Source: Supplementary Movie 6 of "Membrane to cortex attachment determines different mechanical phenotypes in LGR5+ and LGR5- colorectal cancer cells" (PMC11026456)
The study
The authors use organoids grown from a patient's colorectal tumour and compare the mechanics of cells that do or do not express LGR5, a cancer stem cell marker, both as single cells and as multicellular clusters.

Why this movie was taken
It is part of the description of cluster shape, movement and traction on a flat substrate. Organoids were taken out of 3D matrix and placed on a soft polyacrylamide gel (3 kPa) coated with collagen I; filming began about 24 h after seeding. This cluster belongs to the group with high LGR5 signal (LGR5-high). Left: phase contrast with TdTomato (red), driven by the endogenous LGR5 promoter, so LGR5+ cells are red and LGR5- cells unlabelled. Right: traction stresses on the gel at the same times, computed from displacements of fluorescent beads in the gel; arrows are traction vectors and the colormap shows their magnitude. One frame per hour, 0 to 15 h. Scale bar 25 µm.

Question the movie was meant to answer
How do the shape and position of an LGR5-high cluster behave over time, and where and how strongly does it exert traction on the gel?

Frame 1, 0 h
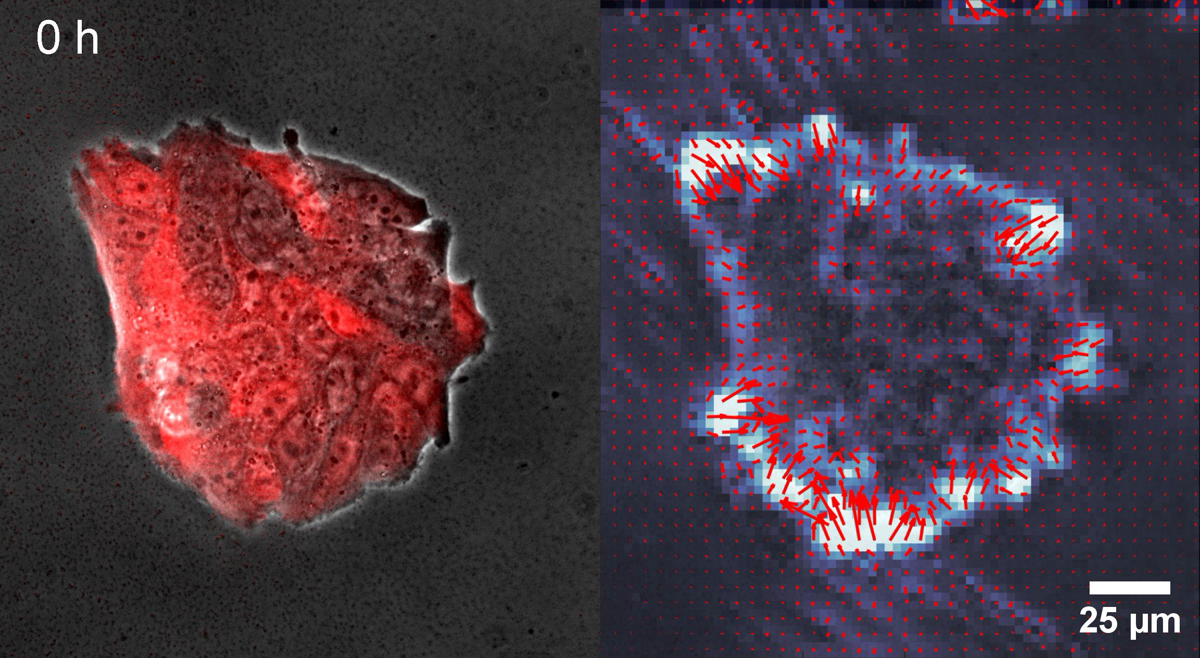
The cluster is a small epithelial island of colorectal tumour cells that has flattened onto the collagen I-coated gel and is pulling it inward from its rim. Cells of this kind grip collagen through integrins, and actomyosin contraction loads those adhesions. Where cadherin junctions couple neighbours, the tension passes from cell to cell, so inward pulls on opposite sides can balance and the largest traction builds up at the edge, as in keratinocyte and stem-cell colonies (PMC4585749). TdTomato reports LGR5 promoter activity, and the experiment asks whether an LGR5-high cluster holds its shape and place or spreads and moves, and how its traction is arranged.

About a day after seeding, the island averages roughly 125 µm across and is cohesive, with cells thin enough to show nuclei and nucleoli. Most cells carry TdTomato at varying levels, while some near the upper right margin are nearly unlabelled, so the cluster is mixed. A few bright, rounded bodies at the lower left may be cells that are dividing, dying or sitting on top of the layer.

Traction is strongest along the lower margin and at protruding corners, where vectors point inward, and weak beneath the interior. The concave right-hand edge between adhesive corners suggests a margin under tension, perhaps from a contractile actin cable, though actin is not labelled.

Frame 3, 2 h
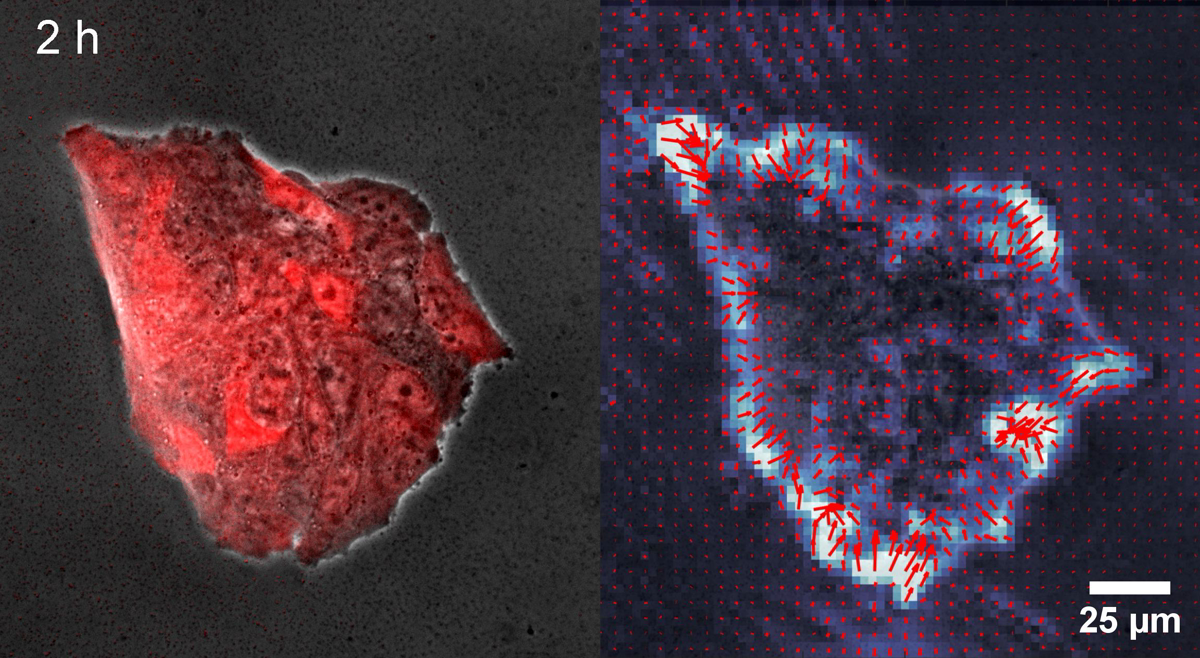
The cluster is spreading outward at several places while staying one cohesive sheet. Cells at the upper left draw out into a sharp corner, and the lower margin advances by roughly 10 µm, mostly in the second hour. A TdTomato-positive cell on the right first extends a pointed protrusion with a gap behind it, then broadens along the edge and fills the concavity. That rapid filling makes a stable actin cable there less likely.

Traction stays at the rim and points inward, so the advancing margins are probably forming new adhesions that myosin loads as they move. The lower-left hot spot fades into a more continuous band as the margin there straightens and draws in slightly, suggesting that anchorage was released and its load shared.

Just inside the lower-right edge, vectors now converge on one patch, as if one or a few cells were contracting locally, although a bead-tracking error could look similar. The rounded bodies at the lower left are gone; they may have respread or detached.

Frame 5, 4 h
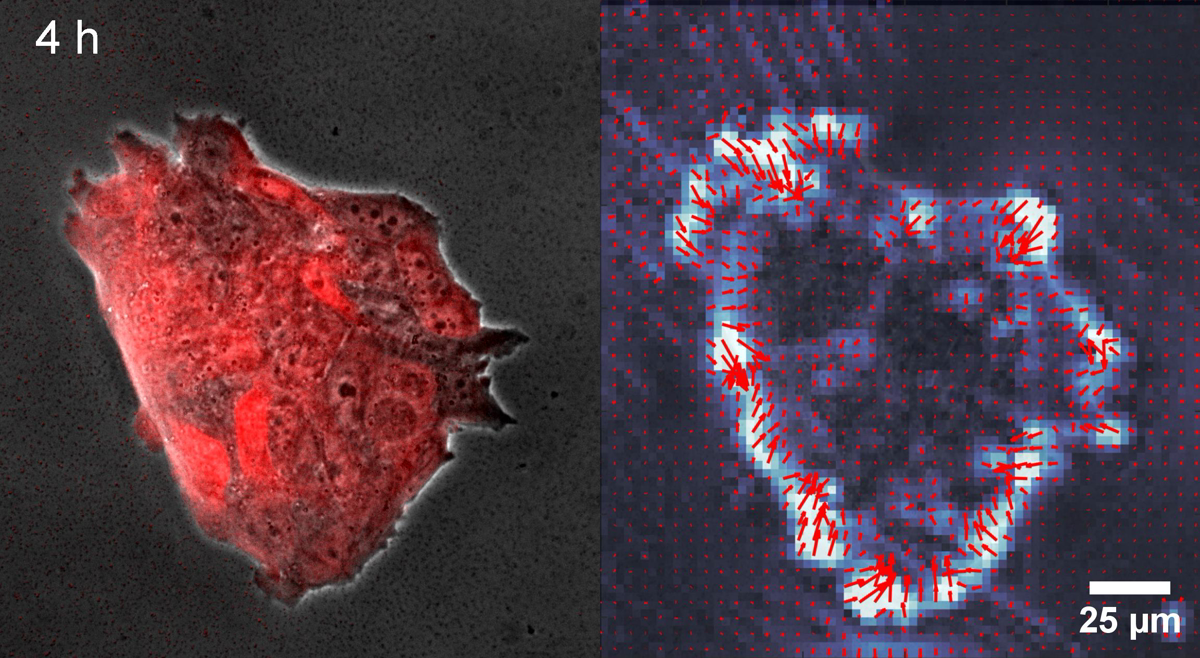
The cluster is remodelling its rim while staying cohesive and almost in place, because it extends and withdraws at different sites. The upper-left corner gives up its single sharp anchor by 3 h and rounds into a broad lobe, which by 4 h has frayed into several points with notches between them. Traction there passes from one hot spot to an inward-pulling band, as expected if the old adhesion released and several new ones took up myosin-generated load.

The right margin likewise replaces one tip with two spiky protrusions, which are blunt at 3 h and long by 4 h. The lower one comes from a cell with little TdTomato, so protrusion is probably not confined to LGR5-expressing cells. The upper one runs just beneath a TdTomato-positive cell and could belong to it, because thin extensions hold less reporter. Their traction is moderate, so reaching outward need not mean pulling hardest. The lower tip gains roughly 10 µm, mostly by 3 h, and stays strongly loaded.

The convergent lower-right patch was gone by 3 h, so it was brief or a tracking error; a similar convergence now sits on the left edge.

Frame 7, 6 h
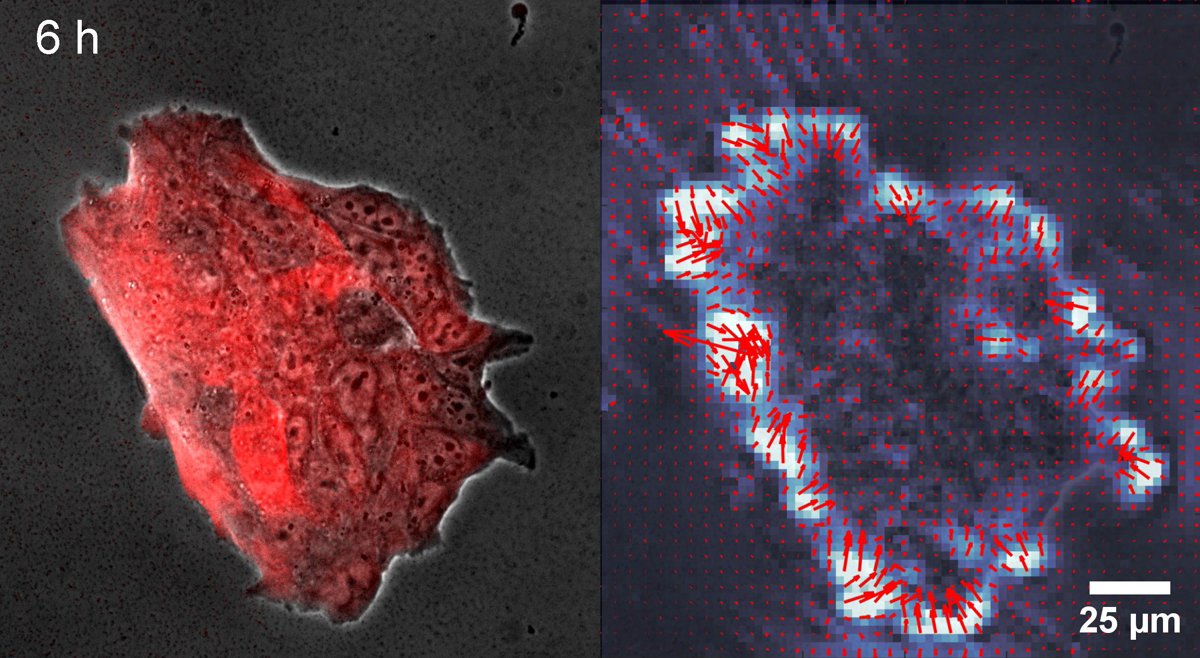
The cluster is reaching farther with a few anchors while most of its rim stays loaded and the sheet stays cohesive. The lower of the two right-hand spikes has extended and shifted more than 10 µm along the margin toward the bottom tip, which also advances. By 5 h it pulls strongly inward, so this protrusion, only moderately loaded at 4 h, has probably built adhesions that myosin now loads.

The margin between spike and tip becomes concave, and its traction almost vanishes as the ends stay loaded. This stretch is probably poorly attached and hangs between anchors, passing its tension to them, perhaps through an actin cable or the taut cortex. Elsewhere the grip is not thinning out: about three quarters of the rim carries strong traction at 6 h, as it did at 4 h.

At the upper left, the frayed points merge into two corners around a notch, each with its own hot spot, while the upper-right hot spot fades after 5 h.

The left-edge patch persists at the same place on the gel, but its vectors splay in several directions, some outward. Cells pulling inward should not produce that pattern, so a recurring tracking fault is likely there. TdTomato-bright cells change shape and position inside the sheet, suggesting that neighbours rearrange without breaking it apart.

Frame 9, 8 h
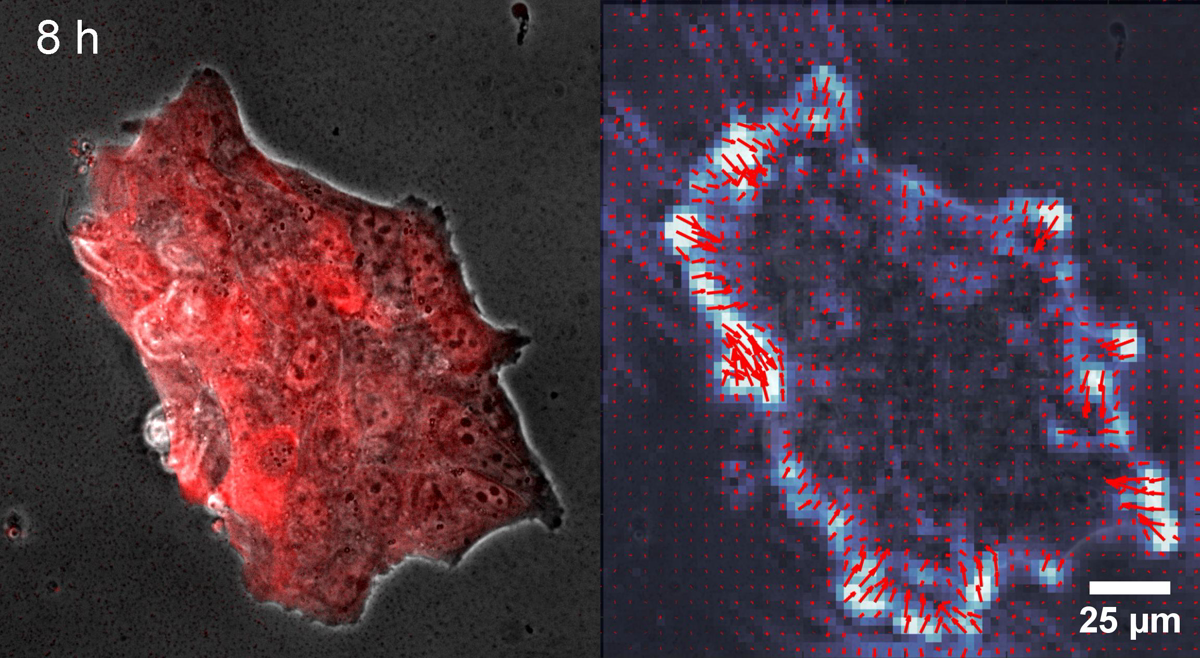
The cluster pulls on more gel at 7 h than at any time so far and then loses much of that load by 8 h, as its left flank loosens. The strongly loaded area falls by nearly half in that hour, and the strongly loaded share of the rim drops from about three quarters to half.

The lower-right protrusion keeps its strong inward traction while moving roughly 20 µm outward and toward the bottom. Its cells are probably replacing loaded adhesions with new ones further forward. The cells behind it fill part of the concavity beside it, but traction there stays low, so that margin is mobile even if weakly anchored. The upper lobe narrows into a point that advances about 11 µm, mostly in the first hour, and the margin from there to the upper-right corner draws straight.

Between 7 and 8 h, the smooth left margin becomes folded, with rounded bodies and fragments beside it, and the TdTomato-bright cell low on that flank loses its smooth outline. Traction along the margin below the left patch falls. Cells there have probably lost grip through retraction, extrusion or death. At 7 h, the patch's longest vectors point in opposing directions, which strengthens the doubt about bead tracking there.

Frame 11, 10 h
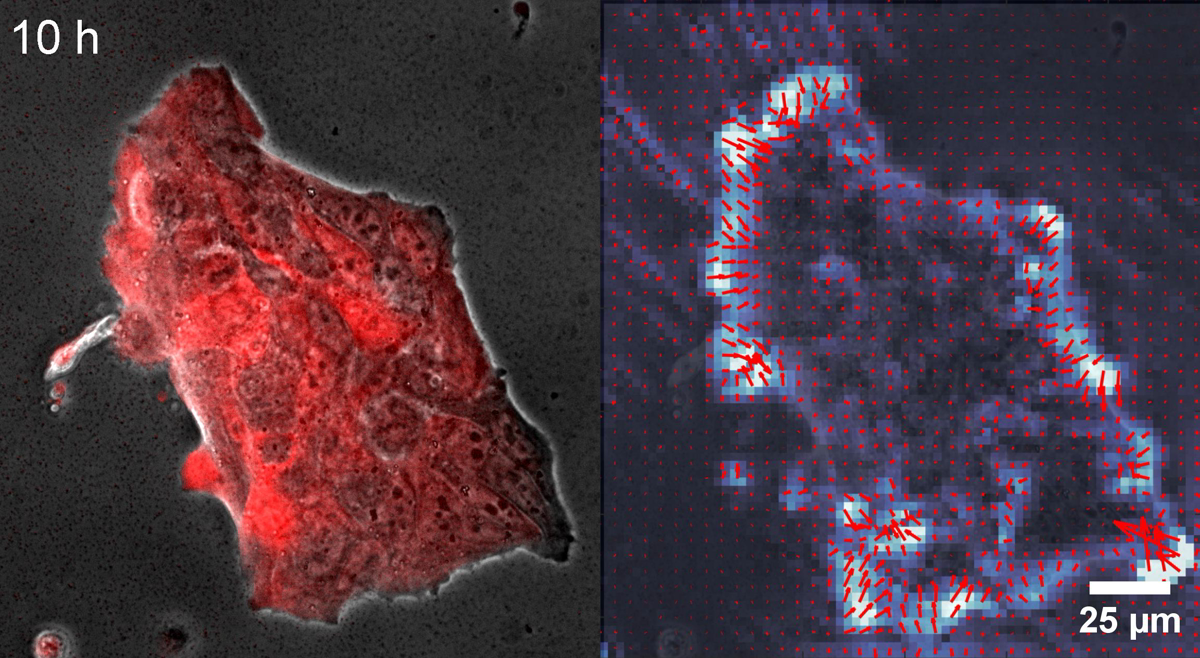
The cluster is shifting toward its lower-right end, because its left flank gives way while the opposite corner keeps advancing. The upper-left corner still pulls strongly at 9 h, with streaks trailing from it, but by 10 h the margin there has withdrawn about 12 µm and carries an inward-pulling band, so the cells probably released old adhesions and gripped again further in. A thin strand left outside, with some TdTomato, is probably a retraction tail or torn cell process.

Lower on that flank, the folded margin smooths and draws in until traction nearly vanishes, which favours retraction, though a rounded TdTomato-positive cell lying free at 9 h keeps cell loss possible. As that edge goes slack, traction converges on a patch inside the lower-left corner at 9 and 10 h. Cells behind the old margin may now be gripping the gel there.

The lower-right tip gains roughly 11 µm under strong inward load. Cells fill the concavity beside it by 9 h, and traction appears along this margin, suggesting that new adhesions now bear force there. The upper right-hand spike is absorbed as the margin straightens.

A cell in the lower interior looks rounded at 10 h, perhaps entering mitosis.

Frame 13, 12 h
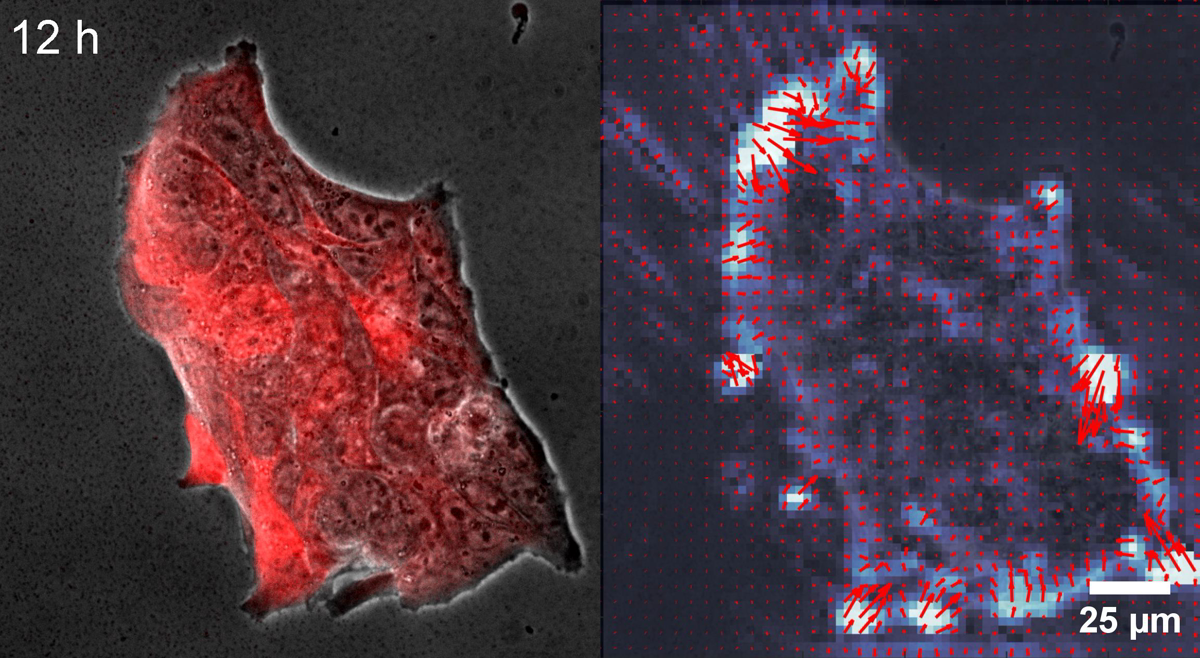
The cluster is renewing its anchors on several sides, and its advance is no longer mainly at the lower right, where the tip gains only about 5 µm. After little change by 11 h, the blunt upper lobe sharpens and advances about 7 µm by 12 h. The upper-right corner also advances, and the low-traction margin between them becomes more concave, consistent with a taut, weakly anchored edge. Traction rises sharply at the upper left and midway along the right margin.

On the left flank, a small TdTomato-positive cell spreads from a rounded shape into a pointed foot with a local traction spot. A brighter cell below elongates into the lower-left corner, where inward traction concentrates. LGR5-expressing cells can therefore occupy loaded margins. A fold or gap beside that corner by 12 h suggests local retraction.

The rounded cell noted earlier persists without visible division, weakening the mitosis reading. Near the right hot spot, another cell becomes granular and phase-bright, perhaps rounding for division or dying.

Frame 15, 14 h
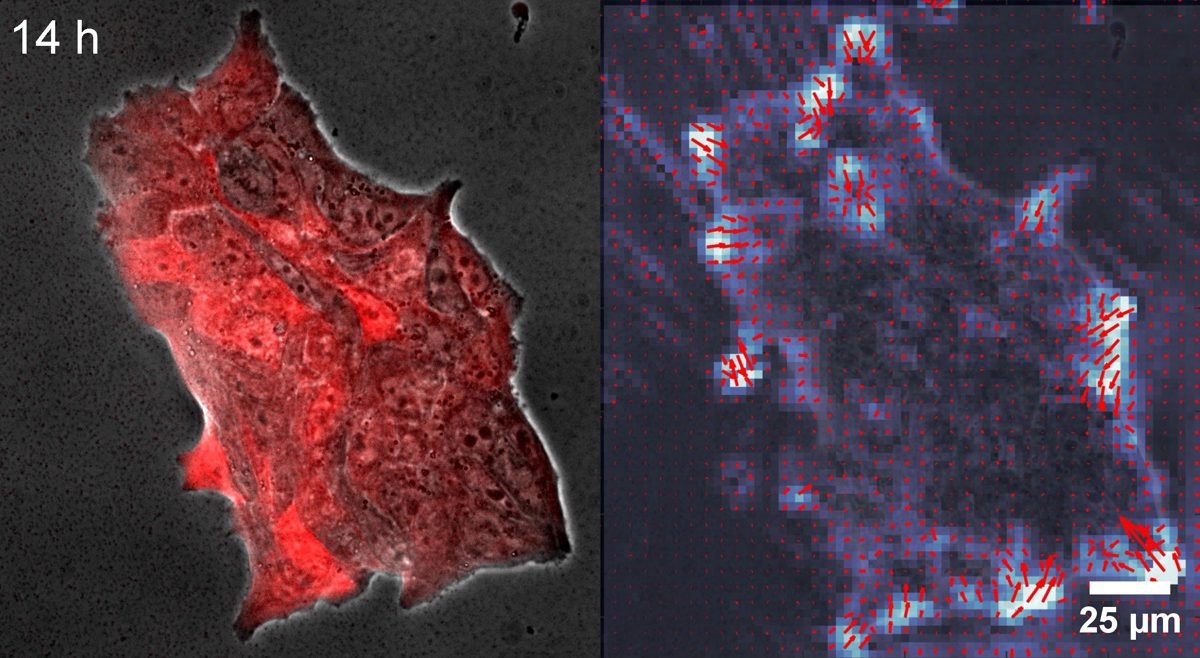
The cluster is spreading outward at its upper end and right flank while trading one heavily loaded margin for scattered grips. At 12 h the upper-left margin pulled hard; by 13 h it thins into ragged points as traction there collapses, and by 14 h it spreads into a broad lobe roughly 12 µm further out. The cells probably released old adhesions before building new ones, because the lobe now pulls from separate spots. Traction also converges beneath an upper interior cell, perhaps a local contraction reaching the gel.

The right margin bulges outward about 13 µm, with load spread along it, while the lower-right tip withdraws slightly but stays loaded. The upper-right corner narrows into a hooked spike loaded mainly near its base.

The phase-bright cell has flattened or divided by 13 h, making death less likely. The left patch has kept its place on the gel since 4 h while the margin retreated past it. It now lies about 6 to 8 µm outside the cluster and still shows vectors, so it is almost certainly a tracking or gel defect rather than cellular contraction.

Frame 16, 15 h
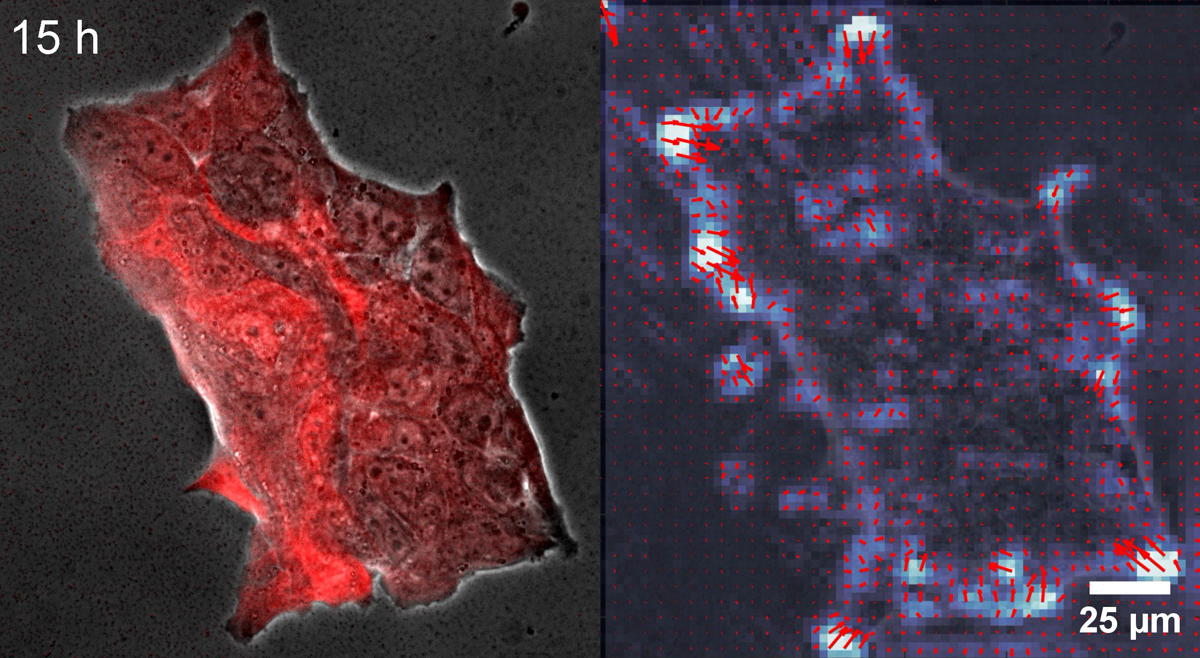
The cluster is gathering the upper-left lobe's scattered grips into a sharp, strongly loaded anchor while relaxing its right flank. That corner advances about 7 µm and its traction concentrates at the tip and at a second spot lower on the lobe, both pulling inward, so the new adhesions have probably matured and now bear myosin-generated load. Traction beneath the upper interior weakens and loses its clear convergence, so that contraction was transient.

On the right, the strong band fades to small spots with little retreat of the margin, which suggests less contraction or partial adhesion turnover rather than detachment. Cells broaden the hooked spike's base, while the small TdTomato-positive foot on the left narrows to a weakly loaded point, probably retracting. Lower-left and lower-right corners still pull strongly.

Over 15 h, this LGR5-high cluster stayed cohesive and remodelled its outline more than it travelled, covering about 40% more gel. Its traction did not grow with it: only about a fifth of the rim now pulls strongly, against half at the start and three quarters at 4 to 7 h. Spreading and total pull were therefore uncoupled, perhaps because the later edge holds fewer mature adhesions. One cluster cannot show whether LGR5 state causes this.

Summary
This cohesive island of colorectal tumour cells pulls inward on collagen at its rim. Integrin adhesions probably transmit actomyosin tension there, while cell junctions balance opposing pulls across the sheet. At 0 h the compact cluster, about 145 µm along its longest extent, pulled hardest along its lower margin and at its corners. By 4 h it had a frayed upper-left lobe and right-hand spikes, and most of its rim was loaded. From 5 to 8 h the lower-right protrusion advanced under strong load. The strongly loaded area peaked at 7 h and fell by nearly half at 8 h, when the left flank became folded before withdrawing by 10 h. The upper-left margin released and regripped repeatedly: it withdrew by 10 h, pulled hard at 12 h, lost traction at 13 h and formed a new loaded corner by 15 h. The cluster ended with about 40% more area, more angular and elongated, about 205 µm along its longest extent. Its traction had declined and become confined to separate anchors, with long weak margins between them.

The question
The movie answers this clearly for this cluster, but only partly for strength and for LGR5-high clusters generally. The cluster changed shape continuously but stayed together and travelled little. Its centre moved about 22 µm toward the lower right by 11 h, then partly back, for a net shift of about 16 µm, much less than its own width. Traction was mostly peripheral and inward, strongest at changing corners and margins, and weak beneath most of the interior (0, 4, 8, 12 and 15 h). About half the rim pulled strongly at 0 h, three quarters at 4 to 7 h, half at 8 to 10 h and a fifth at 15 h. The lower-right anchor stayed strong from 5 h onward. A left-edge patch with conflicting vectors, fixed on the gel from 4 h and outside the cluster by 12 h, is almost certainly a tracking or gel defect. Without a numbered stress scale, and with colours that saturate, absolute strength cannot be read. In the companion LGR5-low movie, stated to use the same colour and vector scales, the cluster stays rounded and domed, pulls from a few weaker spots beneath it and moves roughly 70 µm by 13 h. The two differ strikingly, but one cluster of each kind cannot show that LGR5 state is the cause.

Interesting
First, the lower-right protrusion moved about 20 µm between 6 and 8 h while remaining loaded, perhaps because new adhesions mature before old ones release. The movement is clear; the mechanism is a guess. Imaging labelled paxillin with traction every few minutes would test it.

Second, the upper-right margin became concave and weakly loaded between two corners by 12 h and stayed so at 15 h. It may be a poorly attached edge carrying tension to its ends. Keratinocyte sheets build actin cables along edges over non-adherent gaps (PMC4309897), but I am less certain of a cable here. Labelled actin and laser cutting of that edge would test this by measuring recoil and corner traction.

Third, a weakly labelled cell formed the lower right-hand spike at 4 h, while TdTomato-bright cells occupied the loaded lower-left corner at 12 h. Around the rim, TdTomato brightness showed no consistent relation to traction from hour to hour. Edge position may therefore matter more than LGR5 level. Confidence is low in one mixed cluster whose brightness also depends on thickness; tracking cells across many mosaic clusters would test whether traction follows position or reporter level.

